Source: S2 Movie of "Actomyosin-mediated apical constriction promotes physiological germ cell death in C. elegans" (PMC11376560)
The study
The authors follow individual germ cells in the gonad of living adult C. elegans hermaphrodites, and test how cell size, the actomyosin network and RAS/MAPK signalling relate to physiological germ cell death. Germ cells at the pachytene stage of meiosis are part of a syncytium: each opens on its apical side to a shared cytoplasmic core, the rachis.

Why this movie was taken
It is the tracking recording of a ced-3(n717) loss-of-function mutant, which lacks the caspase that executes apoptosis, made with the same approach as a wild-type recording. The animal is a young adult held in a microfluidic device. Grey shows the cell membranes (SYN-4::GFP, the marker described for the wild type), as a 2.5D projection of the basal germ cell surface on a curved mesh around the gonad. The coloured, outlined areas are tracked germ cells; colours are labels to follow each cell, not a signal, and some are used for more than one cell. Single panel. Frames 7.5 min apart; the printed clock runs from 0 to 592.5 min. Scale bar 10 µm.

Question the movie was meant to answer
How do the basal size and position of individual germ cells change over time in this mutant?

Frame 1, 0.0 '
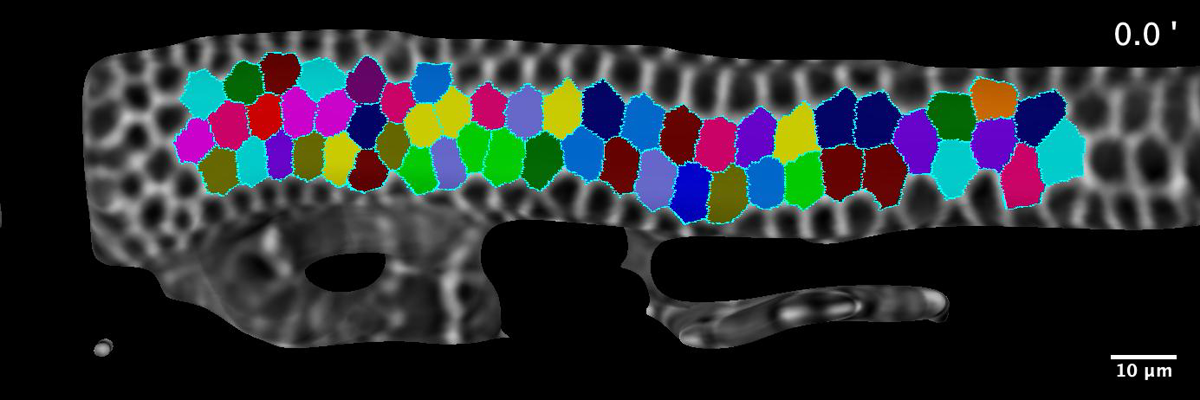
The germline here is one continuous syncytium: each pachytene germ cell is walled off at its sides and base but opens apically onto the rachis, the shared core hidden beneath this basal view. SYN-4::GFP outlines the partitions between neighbours, and the dark interiors are mostly nucleus and cytoplasm. Known from other work, germ cells move proximally as they progress through meiosis, and cytoplasm streams through the rachis to feed growing oocytes. In wild type, many cells in late pachytene, near the gonad bend, die instead: CED-4 activates the caspase CED-3, and sheath cells engulf the corpses. Because openings to the rachis let cells exchange volume, actomyosin tension could make some swell and others shrink. Without CED-3, the recording asks whether such size changes still arise when execution is blocked, and what becomes of cells that shrink.

At the start, the tracked cells form a tightly packed, roughly polygonal sheet with no gaps and no obvious rounded corpses. Basal area is already uneven: about 30 µm² near the blunt edge, rising to about 50 µm² at the far end of the tracked strip. Germ cells enlarge from the distal tip toward the proximal bend (PMC8548275), so the blunt edge probably lies on the distal side and the bend beyond the far end. One frame cannot show whether any cell is growing, shrinking or moving.

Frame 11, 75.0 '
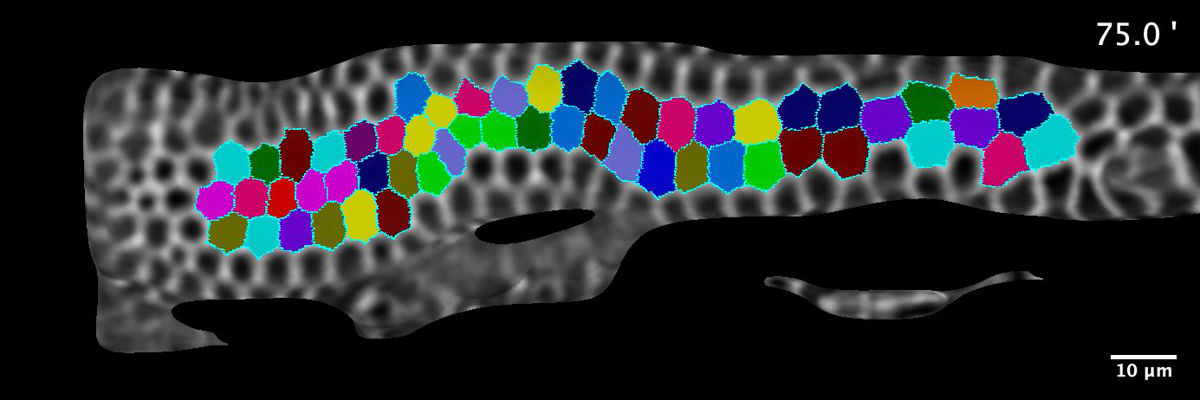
The germ-cell sheet bends as a continuous tissue during these 75 min. The cells near the blunt edge shift sideways, most abruptly between about 52 and 60 min, while those in mid-arm form an arch. Tracked cells keep nearly all their neighbours, so this is collective displacement, probably from the worm moving or the gut and gonad pressing on each other, rather than cells crawling or rearranging. The two ends of the strip move little along the arm, so steady meiotic advance is not yet evident; the view at 30 min repeats the one at 22.5 min and cannot count as a pause.

Basal areas change modestly and unevenly. Several mid-arm cells narrow, and a few near the blunt edge contract while adjacent cells hold or gain area. Exchange with the rachis could produce this, but bending and changed surface angle could too, because only the basal face is measured.

No tracked cell disappears or rounds into a corpse. That fits the loss of CED-3, but the interval is too short to show that deaths are prevented.

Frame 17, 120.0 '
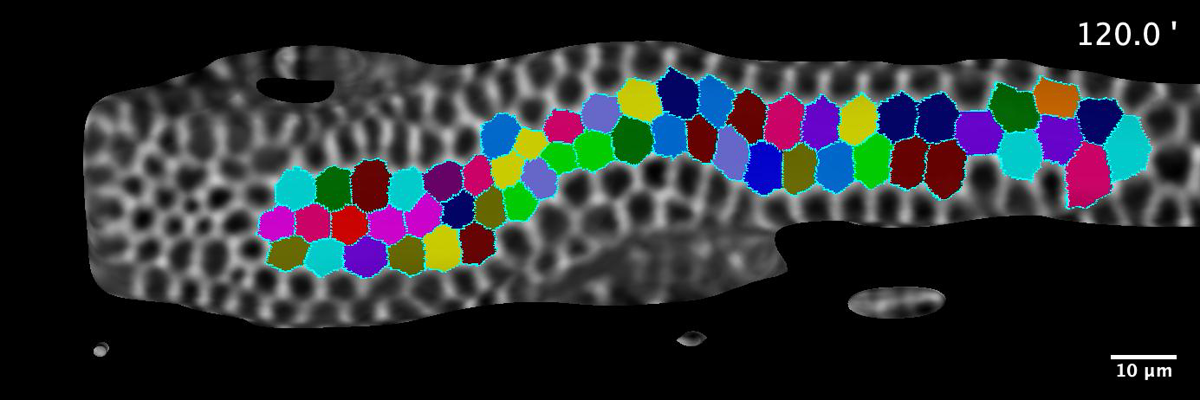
The germ-cell sheet behaves as a deformable, coherent tissue that stretches and recovers. By 90 min the tracked strip is about 14% longer than at 75 min. It slides toward the blunt edge, reversing after 97.5 min, then ends displaced by roughly 10 µm away from that edge, at about its starting length. The cells near the blunt edge jump about 15 µm in the last 7.5 min, too fast and irregular for steady meiotic progression. Body movement or shifting neighbouring organs probably drag the gonad.

The stretch is not entirely harmless to packing: around 90 min, in the far part of mid-arm, one upper-row and one lower-row cell part and the two cells flanking them meet. The new contact persists, so this is a local neighbour exchange, probably forced as the rows slip past each other.

Cells along the sloping part of the arm flatten at 112.5 min but regain basal area by 120 min. Such rapid recovery argues for bending or a changed viewing angle over lasting volume loss to the rachis. All tracked cells persist, with no visible corpse and no clear sustained shrinkage.

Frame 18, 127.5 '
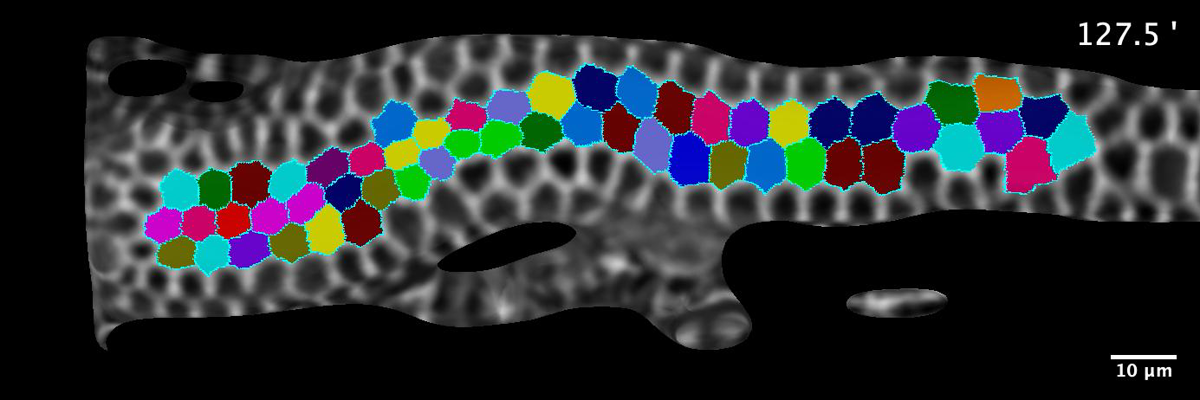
The germline slides back as one elastic sheet, reversing the previous jump. Tracked cells nearest the blunt edge travel about 17-18 µm toward it in 7.5 min, while those at the opposite end move only about 9 µm the same way, so the strip lengthens by roughly 7%. The extra length is spread mainly through the mid-arm, and neighbours stay together. A rapid, reversible stretch like this points to body movement or pressure from adjacent organs, not meiotic progression.

Several cells near the blunt edge lose basal area, including one that had been unusually tall. Because the loss coincides with displacement of the whole group, tilting or compression explains it at least as well as flow into the rachis. All tracked cells persist, without visible corpses.

The blunt edge stays put while intervening cells leave the view, so it is probably a limit of the mapped surface and not a reliable anatomical landmark.

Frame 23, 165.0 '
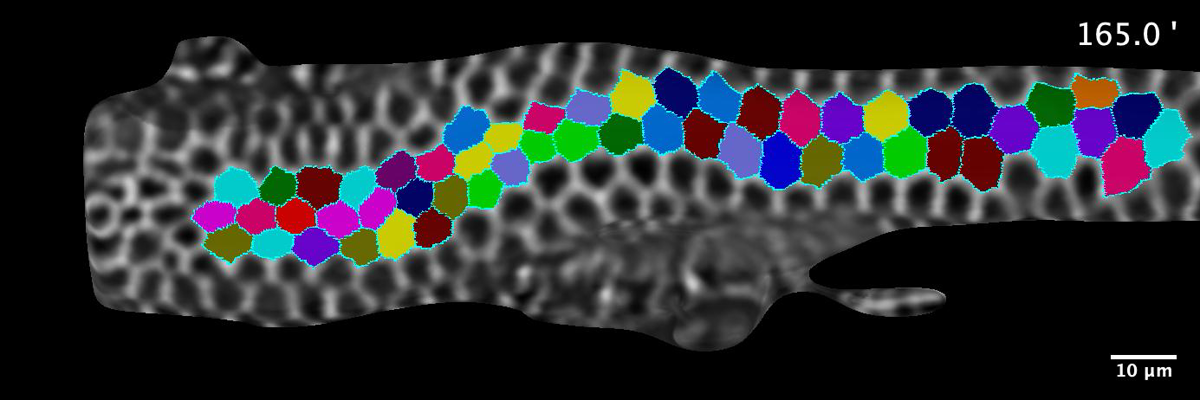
The germ-cell sheet first shortens, then stretches, while remaining one connected tissue. By 135 min the tracked strip contracts by about 5% as its far end slides some 8 µm toward the blunt edge. It re-extends by 142.5 min, and in the last 7.5 min the whole strip moves roughly 8 µm away from that edge with hardly any length change. Such a near-rigid jump again points to the body or neighbouring organs dragging the gonad, not to meiotic progression. More small cells now appear behind the strip, supporting the edge as a limit of the mapped surface.

The strip ends about 5% longer than at 127.5 min, and its mid-arm arch has partly straightened. Several cells nearest the blunt edge have become longer along the arm and shallower across it. That shape change suggests passive stretch, without requiring volume exchange through the rachis.

Tracked cells keep nearly all their neighbours, and none shows sustained shrinkage or corpse formation. This remains compatible with blocked execution, but also with no death having been due here.

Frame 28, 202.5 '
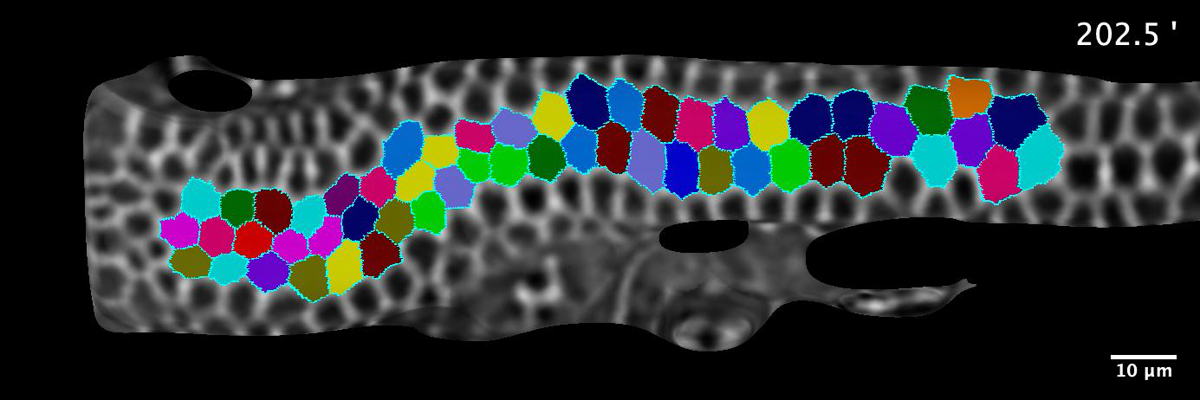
The germline shortens, springs back and shortens again. By 172.5 min the tracked strip loses about 6% of its length, as its far end moves roughly 15 µm toward the blunt edge and its near end only about 7 µm. It recovers by 180 min. The apparent return to exactly that arrangement at 195 min is not elastic recoil: germ cells and gut texture alike repeat the 180-min view, so this is almost certainly a repeated time point. The last 7.5 min bring the strongest shortening, about 11%, although the repeat leaves its true duration uncertain. Changes in the animal's posture or gut probably load and release the gonad. The lengthening noted at 165 min was therefore temporary.

Many mid-arm cells narrow along the arm and become relatively taller across it, as expected of compressed cells held by their partitions. A few on the slope gain basal area; that could be volume from the rachis, but surface tilt or compression is simpler. All tracked cells persist, with nearly all neighbours kept and no sustained shrinkage or corpse. Any slow meiotic advance remains hidden by these movements.

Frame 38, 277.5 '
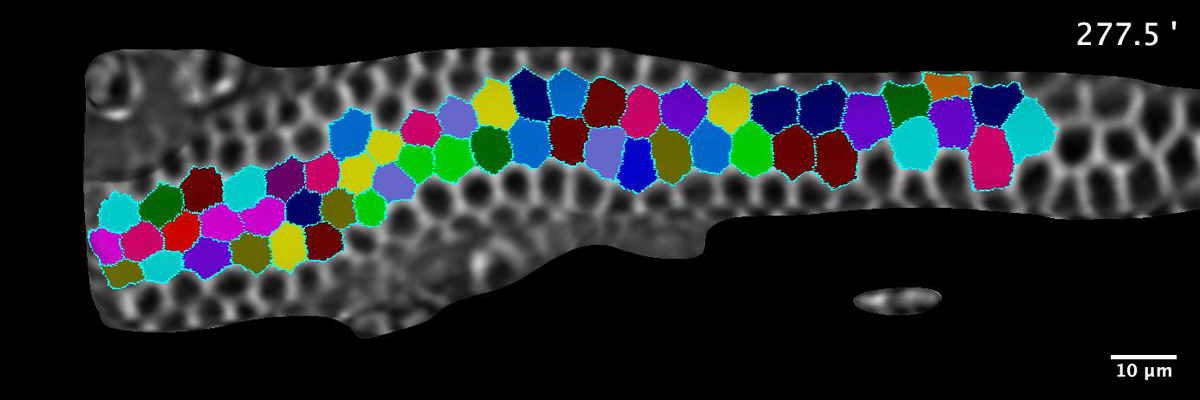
The germ-cell sheet keeps loading and releasing. It lengthens by about 6% at 210 min, slides 10-19 µm toward the blunt edge by 217.5 min, then jumps 20-27 µm away from it by 225 min. It slides back and shortens to about 137 µm at 255 min, then rebounds to about 153 µm by 262.5 min. The strip ends about 7% longer than it began, so the compression at 202.5 min was temporary.

Packing does not recover entirely. Between 210 and 217.5 min two neighbouring sets of mid-arm cells meet four at a point and come apart the other way: the upper row slips about half a cell toward the blunt edge relative to the lower row. Both new contacts last, so the sheet yields locally as well as stretching.

One tracked cell near the far end tests the study's question. Its basal face narrows markedly by 240 min and is still narrow at 262.5 min, as in a shrinking, doomed cell, but is broad again at 277.5 min. Reversible volume exchange with the rachis could do this, though deformation or a shifted outline is simpler. A flattened cell near it lies at the surface margin, where gonad rotation probably hides part of it.

No tracked cell is lost or forms a corpse. The larger untracked cells beyond the far end fit proximal lying that way.

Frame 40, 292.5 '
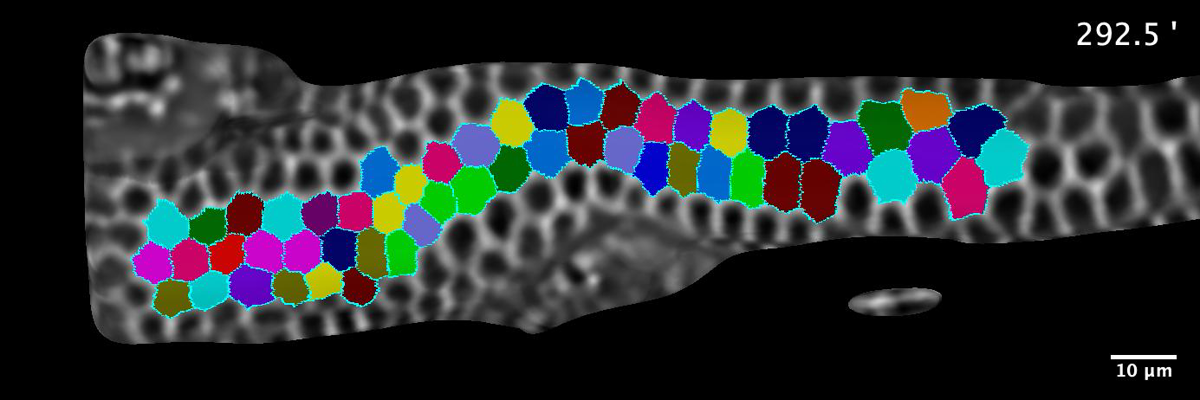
The germ-cell sheet is compressed from both ends, then buckles sideways. By 285 min the tracked strip shortens by about 7%, to roughly 139 µm: its near end moves some 4 µm away from the blunt edge while its far end slides about 6 µm toward it. Length then barely changes, but the cells near the blunt edge swing from a sloping band into level rows, leaving a steeper kink toward mid-arm. Body or organ pressure probably imposes this bend.

At the inner side of that kink, several cells in the lowest tracked row lose basal area, while two cells above them grow taller and cells on the slope broaden. The rachis could redistribute volume this way, but tilt and bending predict the same pattern.

The flattened cell at the far margin regains a broad basal face, supporting the earlier view that gonad rotation hid part of it. All tracked cells persist, with no visible corpse.

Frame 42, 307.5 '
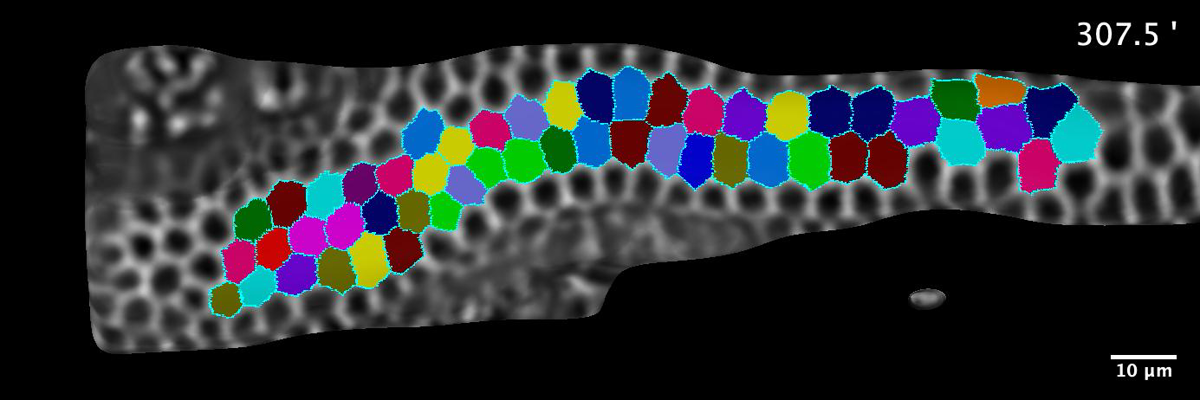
The germ-cell sheet is pulled from both ends and then recoils, undoing the kink seen at 292.5 min. By 300 min the near end moves about 9 µm toward the blunt edge and the far end about 9 µm away, so mid-arm cells broaden along the arm. The near end then springs back some 17 µm while the far end barely moves, leaving the strip near its starting length. Changing body or organ pressure probably drives this.

Cells in the lowest row near the former kink regain basal area, one becoming conspicuously tall. Recovery as the bend relaxes favours tilt and compression as the cause of their earlier loss, although rachis exchange could contribute. At the far margin, one cell flattens again, as expected if the gonad rotates.

Two tracked cells leave the mapped surface by 300 min and are not relabelled when intact tissue reappears there. Their tracks end, but no corpse forms, so this is not evidence of death.

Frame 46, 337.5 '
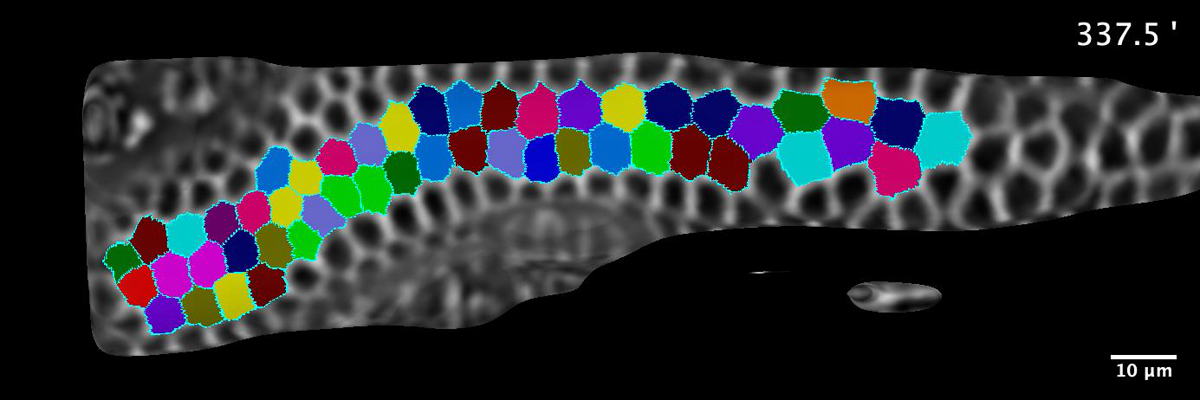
The germ-cell sheet stretches gently, then the whole arm is hauled toward the blunt edge. By 322.5 min the tracked strip lengthens from about 135 to 142 µm, eases slightly by 330 min, then travels roughly 20 µm in one 7.5 min step. Both ends move almost equally, and the surviving tracked cells return to about their starting spacing, so organ or body movement probably drags the gonad nearly as a unit. The larger untracked cells beyond the far end are now better exposed, strengthening the tentative idea that proximal lies there. If so, this jump runs opposite to meiotic progression.

The cell at the far margin that had stayed flattened becomes broad only with this jump, again favouring gonad rotation over refilling from the rachis.

Three tracked cells nearest the blunt edge lose their labels as they are carried to the limit of the mapped surface. No preceding progressive shrinkage or corpse is visible, so these lost tracks are not deaths.

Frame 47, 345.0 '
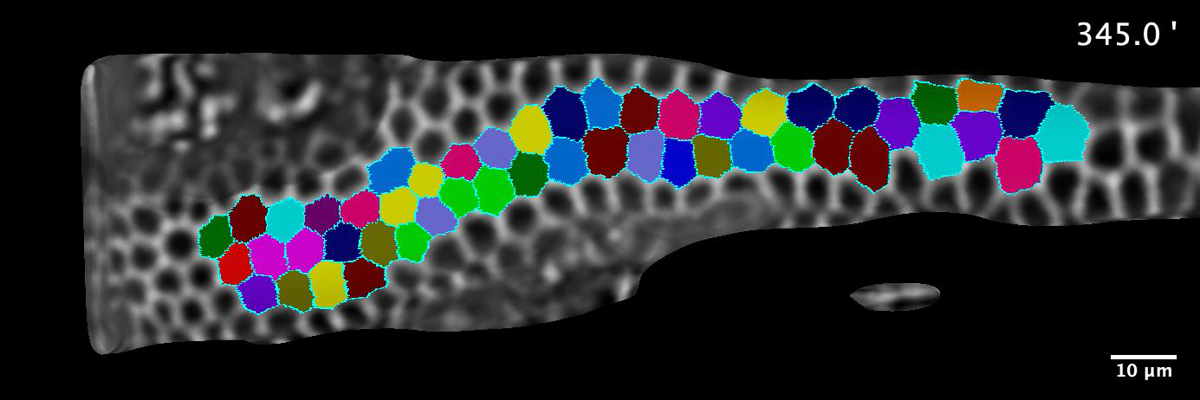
The arm recoils from its previous haul, and the germ cells ride back as a connected but unevenly strained sheet. Mid-arm cells travel about 20 µm away from the blunt edge, the far end about 18 µm and the near end only about 15 µm. The slope therefore stretches and flattens while the far third is slightly compressed, with overall length rising about 3%. This points toward the presumed proximal side, but a reversal within 7.5 min suggests organ or body movement, not meiotic progression.

Cell shapes follow the local strain: the uppermost cell on the slope lengthens along the arm, while a cell in the compressed part grows taller across it. The far-margin cell flattens again as the arm returns, favouring a shifted surface over emptying into the rachis.

Intact small cells reappear behind the strip, where the three lost tracks ended. They stay unlabelled, but no corpse or gap is seen, supporting loss of tracking, not death.

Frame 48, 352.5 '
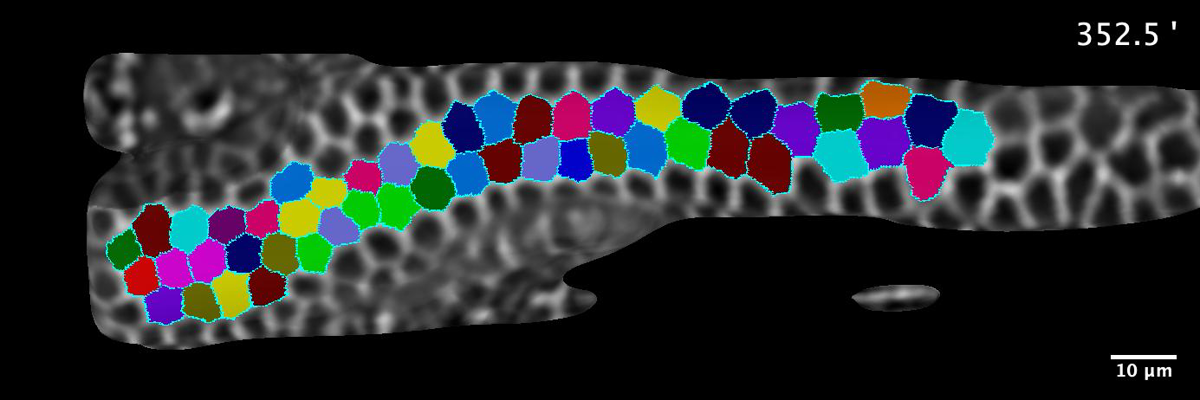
The gonad arm is hauled back toward the blunt edge, largely undoing the previous recoil. The ends of the tracked strip travel about 14-15 µm and the mid-arm cells about 16 µm in 7.5 min, while overall length stays near 130 µm. The small lag at the ends reverses the last strain pattern: the slope is slightly compressed and the far half slightly stretched. Neighbours stay together, so organ or body movement is probably shuttling the connected sheet back and forth, with any meiotic advance hidden beneath it.

The flattened cell at the far margin gains basal height again, its third link to such a shift, which favours rotation over refilling from the rachis. A cell in the lower row near it narrows somewhat, but this brief change cannot be separated from deformation. The large untracked cells beyond the far end are exposed once more, in keeping with proximal lying there.

All currently tracked cells persist, with no visible corpse; sustained shrinkage is still not evident.

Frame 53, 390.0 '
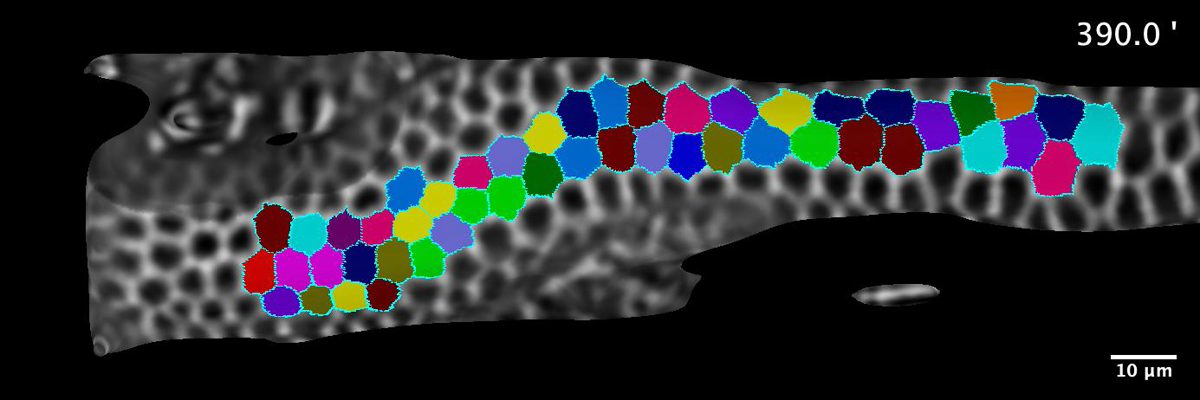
The germ-cell sheet is squeezed, stretched and then carried almost as a unit. Measured between the same cells, the strip shortens from about 134 to 126 µm by 367.5 min, rebounds to about 136 µm by 375 min, and finally jumps some 16 µm away from the blunt edge with hardly any length change. Body or organ pressure again explains this better than meiotic progression.

This squeeze leaves a mark near the far end. Two neighbours part by 367.5 min, and as the strip rebounds the cells above and below them come into contact; the new arrangement is still there at 390 min. Partitions are therefore remodelled or slipped locally while the sheet stays closed.

Four cells in the lowest row near the blunt edge are a useful test of shrinkage. They flatten by 367.5 min as the rows there swing level, recover by 375 min as the slope returns, then flatten again by 390 min as the rows level. Loss of basal area thus follows the bend, as it did at 292.5 min, favouring tilt or compression over lasting outflow to the rachis.

The tracked cell nearest the blunt edge loses its label by 360 min at the surface limit. Intact small cells reappear there without a corpse, so this is a lost track, not a death.

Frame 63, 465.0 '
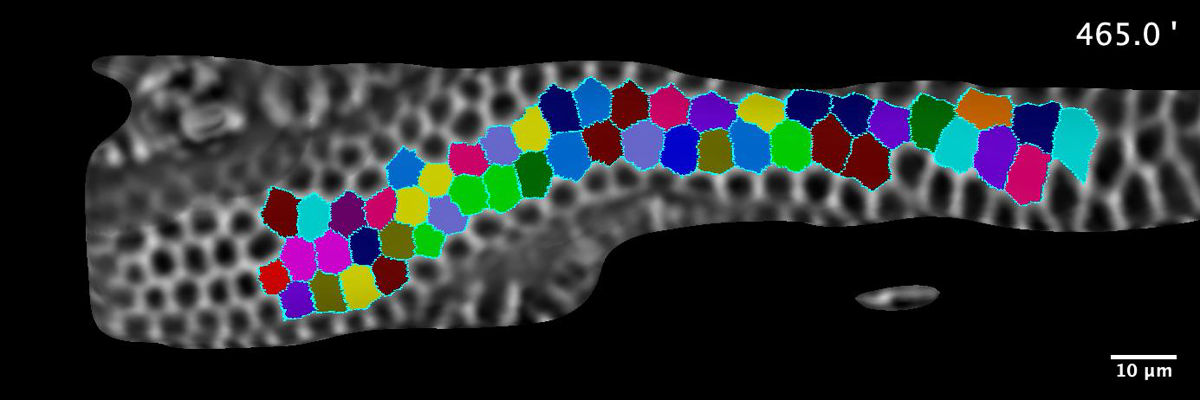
The germ-cell sheet takes its strongest squeeze so far, in one step, and only partly springs back. The tracked strip fluctuates around 130 µm or slightly more until 435 min. In the next 7.5 min the far end is hauled about 18 µm toward the blunt edge while the near end stays put, shortening the strip by about 15%. Mid-arm cells narrow and the slope steepens, as expected when body or organ pressure compresses connected cells. The far end recoils by 450 min, but the strip remains about 4% shorter than at the start. At peak squeeze one more pair of mid-arm cells parts and its flanking neighbours meet, and the contact lasts, so the rows slip again.

The larger untracked cells beyond the far end are exposed at maximum compression, again fitting a proximal position there. The lowest-row cells near the blunt edge flatten and recover repeatedly, ending broader than at 390 min.

One candidate needs following. The tracked cell nearest the blunt edge loses contact with its upper-row neighbour at 420 min, when an untracked cell comes to lie between them, then drops from about 27 to 20 µm² by 442.5 min and stays small through the rebound. Outflow to the rachis is possible, as is tilt or crowding. All tracked cells persist, without visible corpses.

